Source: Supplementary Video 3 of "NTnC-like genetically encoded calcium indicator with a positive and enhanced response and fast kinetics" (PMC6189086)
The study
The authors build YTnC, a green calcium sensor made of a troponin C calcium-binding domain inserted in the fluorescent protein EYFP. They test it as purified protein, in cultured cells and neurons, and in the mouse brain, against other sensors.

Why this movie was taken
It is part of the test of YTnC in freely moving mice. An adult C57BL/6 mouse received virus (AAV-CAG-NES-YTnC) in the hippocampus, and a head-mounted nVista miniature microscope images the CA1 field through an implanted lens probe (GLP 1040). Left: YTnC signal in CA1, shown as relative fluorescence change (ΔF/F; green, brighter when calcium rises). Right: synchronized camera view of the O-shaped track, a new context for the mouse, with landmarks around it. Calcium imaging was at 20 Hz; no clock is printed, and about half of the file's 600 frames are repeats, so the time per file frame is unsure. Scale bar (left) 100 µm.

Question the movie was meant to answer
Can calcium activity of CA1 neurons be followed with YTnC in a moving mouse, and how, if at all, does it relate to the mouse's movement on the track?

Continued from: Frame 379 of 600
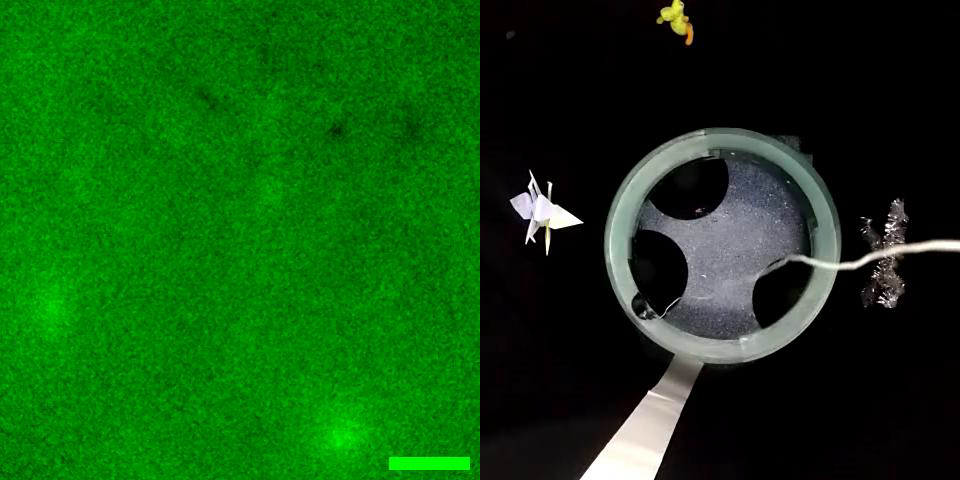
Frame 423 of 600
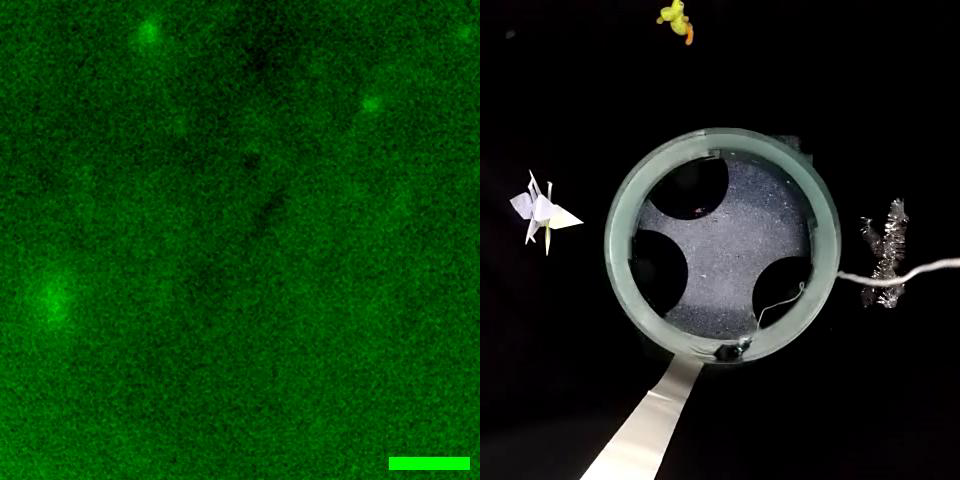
CA1 hands activity from one set of cells to another as the mouse walks to the white strip and slows just past it. The cell beside the scale bar decays steadily to background, so its calcium has cleared. The cell that had emerged with it across the field nearly doubles its excess during the walk and stays bright as the haze falls, which indicates renewed firing.

The cell beside the first cell's site rises as the walk begins and holds a plateau; another near the corner beyond it rises with it. The toy-side cell brightens again as the mouse reaches the white strip and keeps rising while it slows, becoming the strongest soma. Bursts of firing with slow clearance are likely. These two are not newcomers: both were raised around the previous walk and stop, short of the strip, so they are active at more than one position.

Staggered onsets still fit place-tuned cells with broad or multiple fields, but equally a response to moving and then slowing; a single pass cannot separate place from speed or time. The haze is high during the walk and falls during slowing, again matching locomotion, although its rise began before clear travel.

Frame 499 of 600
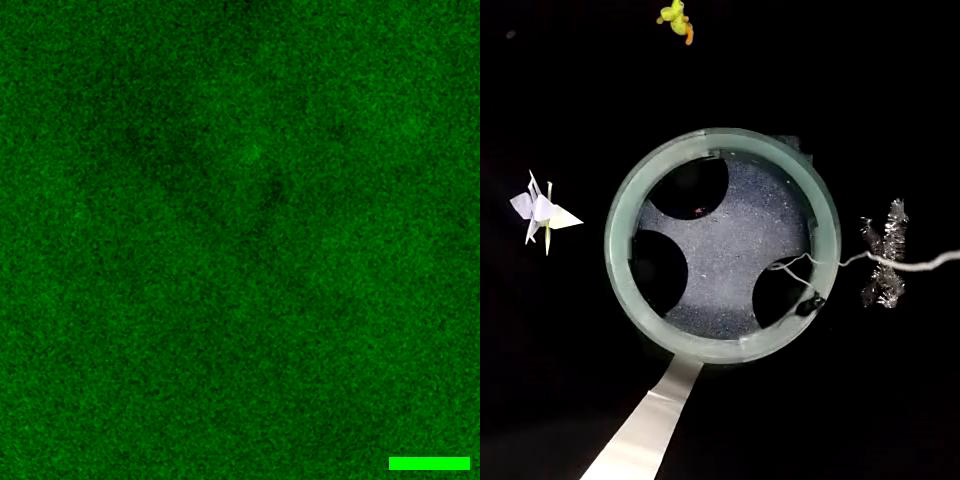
The active CA1 cells finish their transients one after another while the mouse rests just past the white strip, then walks toward the tinsel side. The toy-side cell dims through the haze's trough and the walk until it disappears, and the far-side cell declines over the same stretch. The cell beside the first cell's site fades sooner. Their decline while the haze at first rises suggests that firing has eased and pumps are clearing calcium. One further cell, in the same quarter of the field, rises while the mouse is still resting and fades during the walk, so a modest burst began without travel. A weaker patch beyond the first cell's site rises late.

The first cell's site deepens to a dark spot matching its soma in place and outline. That neuron is probably at its quietest, below a resting image that included its own activity.

The haze climbs as walking begins, then falls while the mouse is still advancing. Walking therefore does not sustain it, which weakens the walk–stop match; arousal, posture or blood flow may contribute. The central pair again stretches and switches near dark marks. Its summed signal also grows, so a small calcium rise may accompany the tissue movement there.

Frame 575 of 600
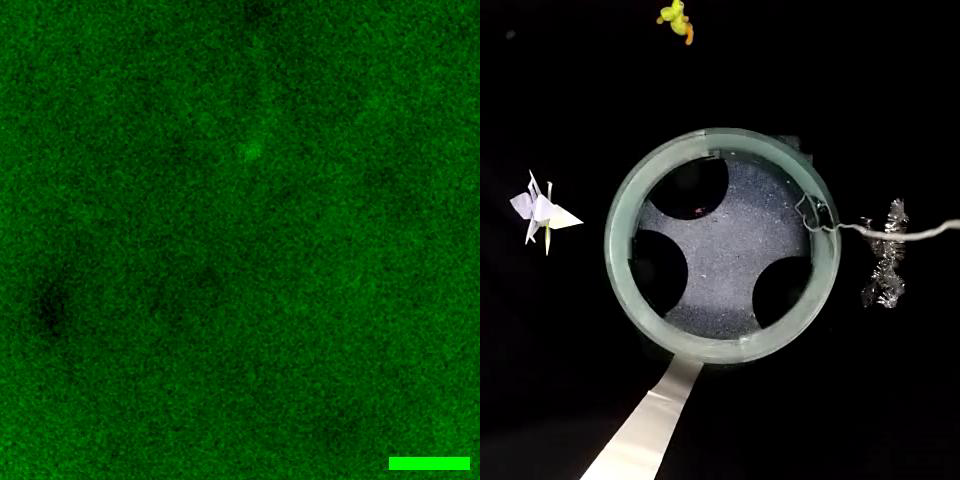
The first CA1 cell fires again as the mouse resumes walking between the white strip and the tinsel, then clears its calcium over the walk. Its site turns from a dark spot into the field's most distinct soma within a few frames and then dims in place. The dark spot was therefore the quiet cell itself. It has now been active at widely separated parts of the track, so one compact place field does not explain it; several fields, an interneuron, or a tie to setting off remain possible.

As it fades, the cell beside it rises while the mouse pauses next to the tinsel and stays raised as the animal moves on. The two neurons, about 60 µm apart, thus fire in sequence.

The haze falls as the mouse leans over the outer edge and bottoms out as it draws back, as in two earlier reaches, which supports a posture-linked part. It then rises with walking, dips during the pause and rebounds as the mouse moves on.

The central pair shifts while the active somata stay put, so movement still shapes its signal. A dark spot deepens across the field, exactly where the far-side cell had been active, so a neuron now quieter than its resting image is more likely than a vessel.

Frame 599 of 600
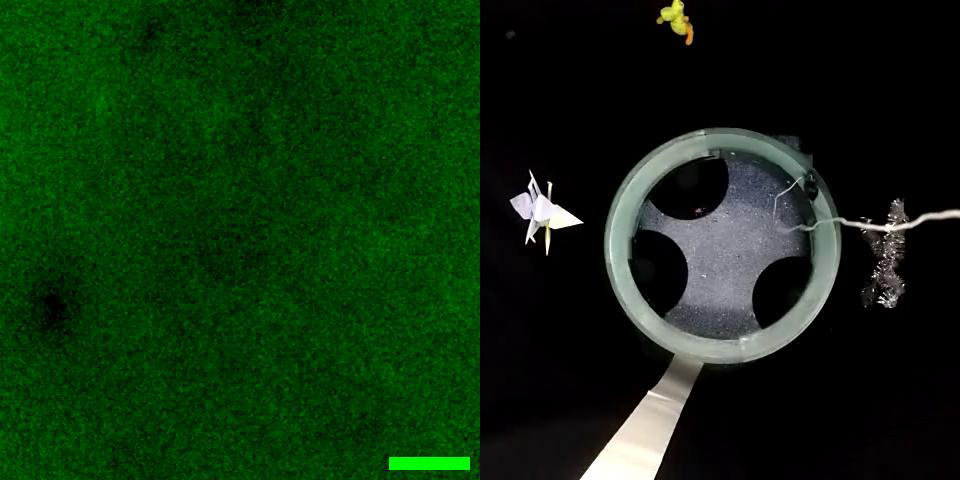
CA1 ends the movie with no strong somatic transient as the mouse creeps from beside the tinsel a short way toward the toy. The cell beside the first cell's site, raised since the pause at the tinsel, keeps its excess for a while and then clears its calcium. The first cell's site is close to background, neither raised nor dark. The central patch fades with the haze, returns beside a briefly dark streak, then stays compact through the haze's peak before it disappears. A modest calcium rise and clearance could explain that last phase, but its small shift and the streak still suggest tissue movement or changing blood content. Another diffuse patch, opposite the scale bar, is too faint to call a burst.

The haze dips, climbs and falls again during one slow advance, so travel alone does not set it. The dark spot at the far-side cell's site persists through every swing, which fits that neuron being quieter than in the resting image used for ΔF/F.

Overall, YTnC resolves individual transients in a moving mouse, with staggered timing. Several cells fired more than once, and the first did so at separate places, so simple one-place tuning is not supported for it and remains untested for the others.

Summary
CA1 neurons take in calcium when they fire, especially in bursts, then clear it with pumps and exchangers. Cytosolic YTnC brightens and dims with it, reporting spiking indirectly and with delay. Times are file frames because seconds are unsure.

One cell is strongly active at frame 1 and fades by 35. Weaker, staggered transients follow from about 45 to 239 as the mouse moves past the toy and halts midway to the paper bird. The first cell fires again around 194, 244 and 532. A far-side cell is raised from about 260 to 345. Around 330–337, just after a stop, the scale-bar cell, the toy-side cell and a third cell rise together; the scale-bar cell clears by about 400. The toy-side cell and the neighbour of the first cell fire again at the white strip (380–423) and fade by 499. That neighbour rises once more beside the tinsel (557). By 599 no strong transient remains, and the mouse has covered about nine-tenths of a lap. Diffuse haze swings throughout, from neuropil calcium, blood flow or focus in unknown proportions.

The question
The movie answers partly. CA1 calcium can be followed in a moving mouse: individual somata rise and fall independently of the haze, and the same somata can be recognised when they fire again.

The link to movement is loose. The first cell fires between toy and tinsel, midway from toy to bird, on setting off past the bird, and again before the tinsel, so it has no single compact place field. The toy-side cell and the first cell's neighbour are also active at several positions. Transients begin or persist during pauses (76–105, 330–366), so walking is not required. Other cells fire once, which place tuning could explain. One lap without a return leaves place, speed, posture and time confounded, and on a similar new track place fields took 247 s on average to form [PMC8775446]. The haze is modestly higher during and just after walking (correlation about 0.4–0.5), but late walks carry little.

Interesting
1. Compact dark spots sit on cells active at other times. The first cell's dark spot matches its outline and turns bright at 526–530; the far-edge spot at 599 lies on the cell active from 331 to 490. A quiet neuron below a reference raised by its own activity is likely, with good confidence; the anesthetized-mouse movie (Video 2) shows the same change. Raw fluorescence with a low-percentile baseline would test this.

2. The haze has several parts. A branching vessel tree brightens with its crest (18–57), and troughs fall at the end of three reaches over the track edge (220, 299, 521). Bright-dark pairs far apart switch together, showing slight tissue movement. Neuropil calcium is not excluded. A calcium-insensitive fluorophore alongside YTnC, with head acceleration, would separate these.

3. Some somata stay bright for long, notably the scale-bar cell (334–366), while another loses half its signal in about 15 frames (76–90). YTnC also decays about as fast as R-GECO1 in cultured neurons [PMC10626279]. Continued firing is therefore likelier than slow sensor release. Simultaneous electrophysiology and many laps would show what sustains it.

